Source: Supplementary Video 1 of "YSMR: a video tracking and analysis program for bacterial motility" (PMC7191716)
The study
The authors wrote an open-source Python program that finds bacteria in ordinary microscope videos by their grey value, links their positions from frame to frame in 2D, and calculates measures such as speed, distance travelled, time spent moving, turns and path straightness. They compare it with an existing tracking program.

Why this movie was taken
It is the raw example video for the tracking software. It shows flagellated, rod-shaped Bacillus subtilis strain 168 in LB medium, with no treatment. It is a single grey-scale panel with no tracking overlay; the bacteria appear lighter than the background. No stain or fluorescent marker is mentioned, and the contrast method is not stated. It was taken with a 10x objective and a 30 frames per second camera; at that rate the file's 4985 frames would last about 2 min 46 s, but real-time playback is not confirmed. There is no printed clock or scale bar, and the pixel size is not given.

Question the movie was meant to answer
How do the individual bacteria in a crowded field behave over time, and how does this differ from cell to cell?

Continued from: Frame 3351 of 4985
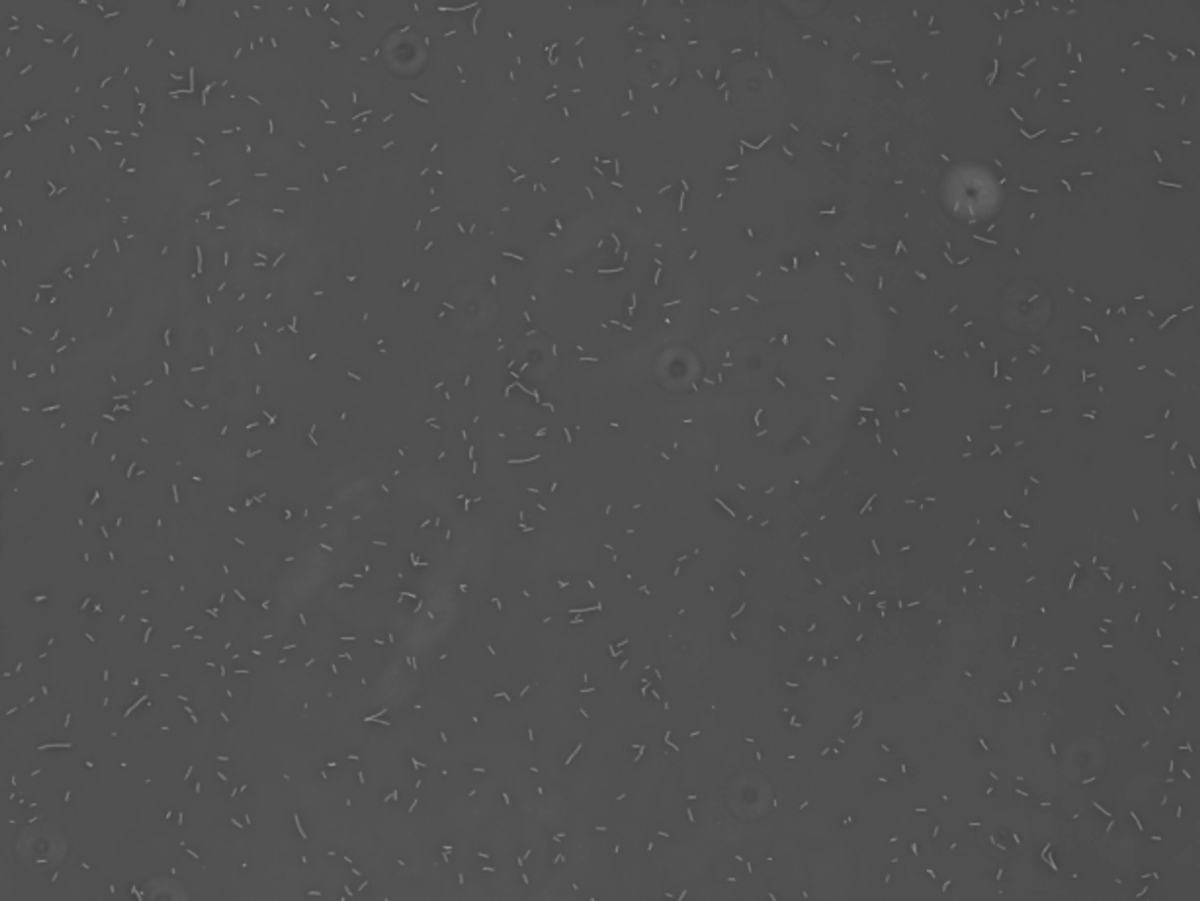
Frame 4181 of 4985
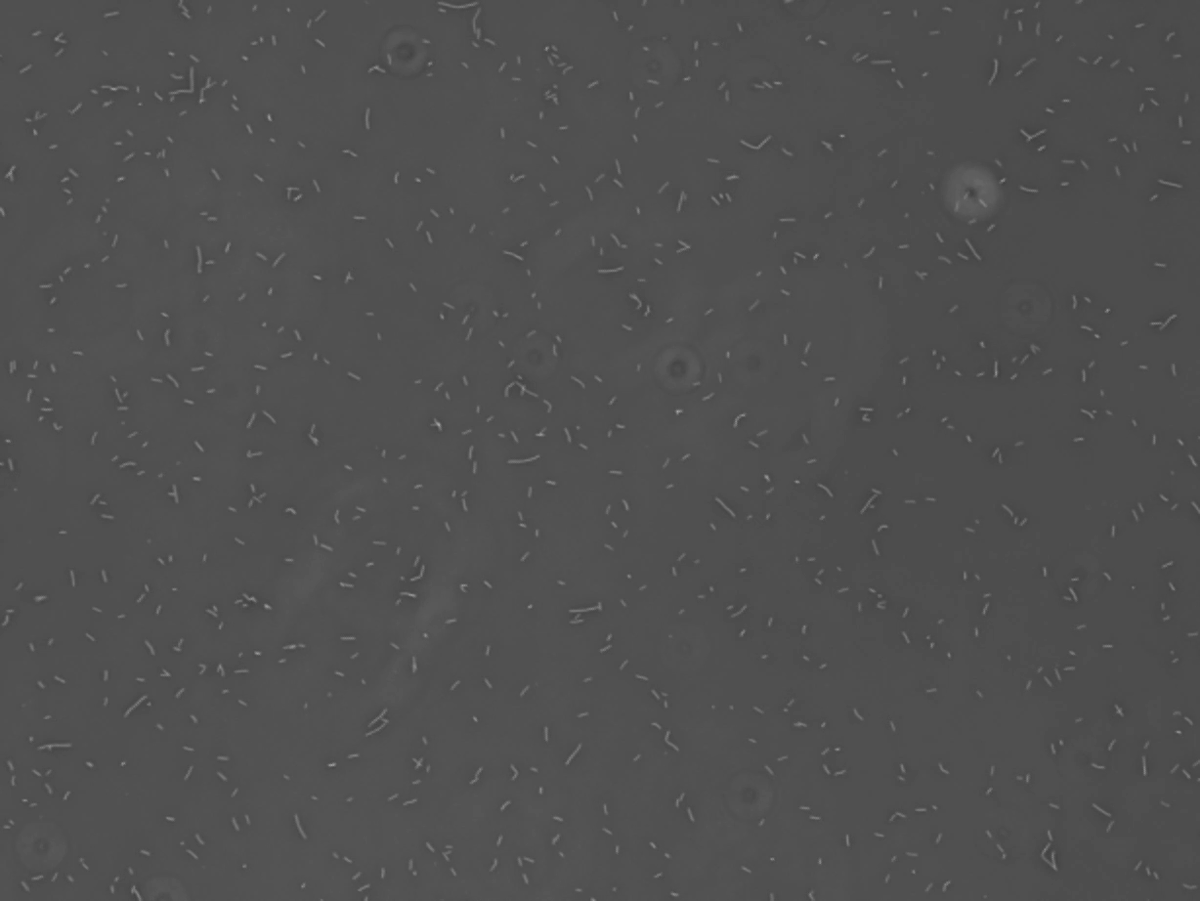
The population keeps exchanging its loosely held cells while the anchored set persists, now about 139 s in if playback is real time. The wide V, the central forked chain and most long straight chains keep their place, but one long rod near the lower right has left. In the lower part of the field, the V now appears as two nearly parallel rods. The fixed rod has barely moved; the loose chain has swung round it, resting now on its end and now on its side, and has come to lie alongside. It pivots as a weakly held partner would.

On the left, the rods crossed in the last note lie apart again, supporting a chance encounter. An anchored rod nearby has gained a side branch, and its origin can be seen. About 25 s ago a short rod moved straight up to it over roughly a second, touched it and stayed. The branch flaps through a wide angle but does not leave, so this is a motile cell caught by one end. Part of a string of separate short rods has also kept its arrangement for about 28 s, longer than free Brownian motion should allow, so many short cells are probably stuck as well. Other short rods still swim, turn or bunch together, so attachment varies from cell to cell.

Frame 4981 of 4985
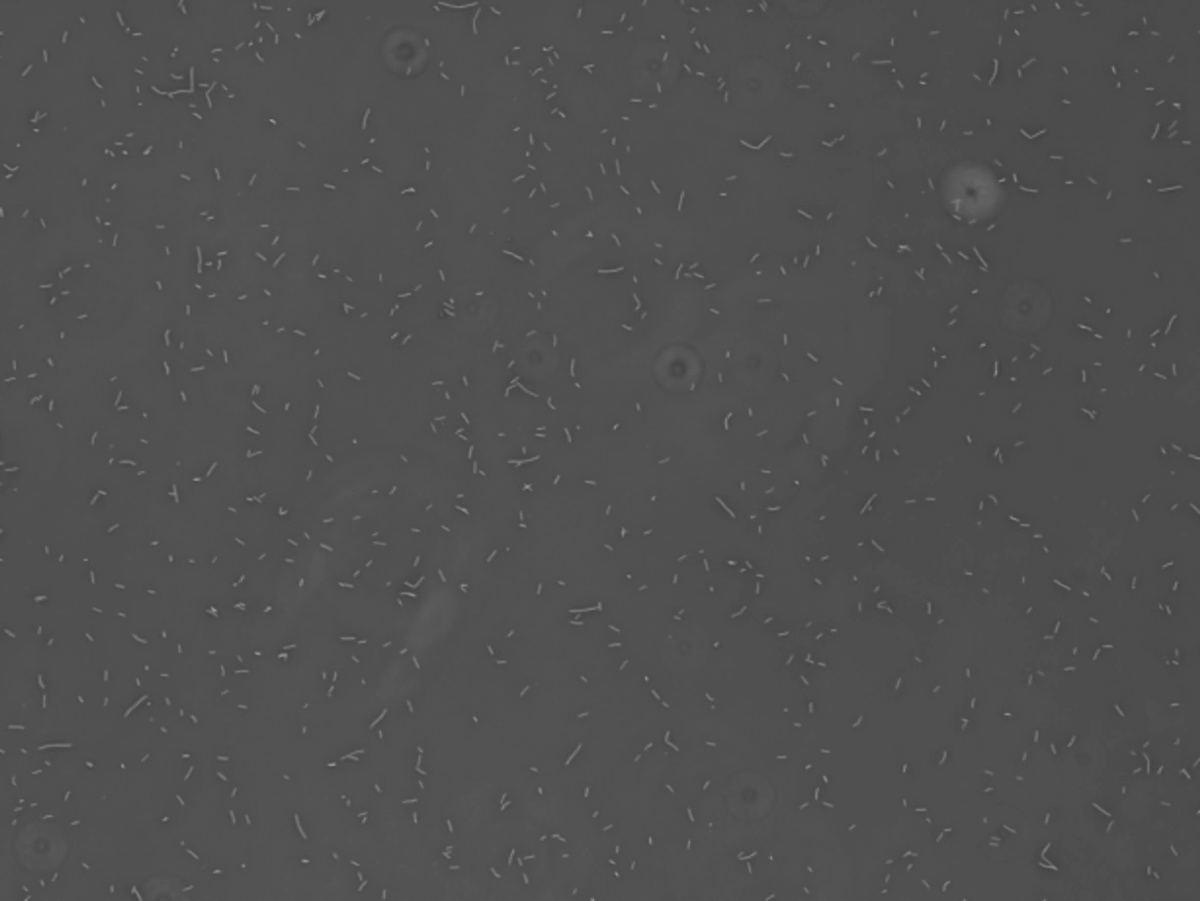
The population ends, about 166 s in if playback is real time, with the same kinds of cell but somewhat less swimming. In this last interval about one in six of the short rods that can be followed makes directed runs, against about one in four at the beginning, and their speed has slipped from about 1.5 to 1.3 body lengths per second. The share that does not move has risen to about a third. Gradual capture by the glass or falling oxygen and motor power could each do this. Density is similar, and the wide V, the central forked chain and most long rods hold their places.

Of the two nearly parallel rods in the lower part of the field, the fixed one remains. Its partner has slid off and drifted away intact, so the pair was two chains in contact. On the left, the anchored rod keeps its side branch. Because that cell arrived by itself, its hold of about 50 s is lasting adhesion and not an unseparated joint. A compact crossed unit nearby has become an open V, stable through the last second, though replacement cannot be excluded. Stillness alone cannot separate attached motile cells from SigD-off ones.

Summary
Bacillus subtilis is known to swim by turning flagella with ion-driven motors, running when the filaments bundle and reorienting when they loosen. Neither flagella nor gene expression is visible here. Assuming 30 frames per second, about a quarter of the short rods that can be followed make directed runs of at least two body lengths in three seconds, at about 1.5 body lengths per second. Their runs persist as swimming does and point in all directions, so neither Brownian motion nor flow explains them. About 30% of short rods do not move, and the others jiggle, turn or spin in place. The wide V, the curved chain in the central fork and most long rods stay fixed throughout, probably stuck to the glass, while a few long chains drift and rotate. Cells also meet, cross and separate within a second, so some apparent chains are only contacts. By the end the swimming share has fallen to about 17% and the speed to 1.3 body lengths per second, at similar density. No growth or division could be established.

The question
The movie answers this well for behaviour and poorly for cause. Cells differ in kind: runners, cells held for the whole film (about a fifth of all units), cells turning in place, and drifting chains. They also change state. One short rod moves up to an anchored rod near frame 3440, sticks and stays to the end, about 50 s, while another visitor to an anchored rod leaves after about 2 to 3 s (near frames 1620 to 1700). A loose chain docks on a fixed rod in the lower field, swings round it and drifts off again (frames 1700 to 4500). Micrometre speeds are not available because the pixel size is unknown, and tumble rates were not measured. Stillness does not show whether a cell lacks flagella or is attached.

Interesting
First, swimming declines slowly over the film. I am fairly confident of the trend, because the overall image change between close frames falls too, but not of its cause. Oxygen loss under the coverslip and gradual sticking would both fit. A sealed and an aerated chamber, filmed side by side, would separate them.

Second, some short rods turn steadily in one sense on the spot for ten seconds or more, at roughly fifty places in the field, as cells tethered by a flagellum would. The kymograph shows a similar case: a rod tip at the field edge sweeps past in the same direction about every 7 s until about 72 s. I am confident that the turning is driven, less so of its rate, since faster spinning could be undersampled. Angle measurements at full frame rate would tell.

Third, long units are anchored more often than short rods, and those that are free almost never swim. They may be SigD-off chains, or simply have more contact area and drag. I am fairly sure of the trend but not its cause. A flagellin-promoter reporter with membrane and flagellar stains, compared with a non-flagellated mutant, would separate these.

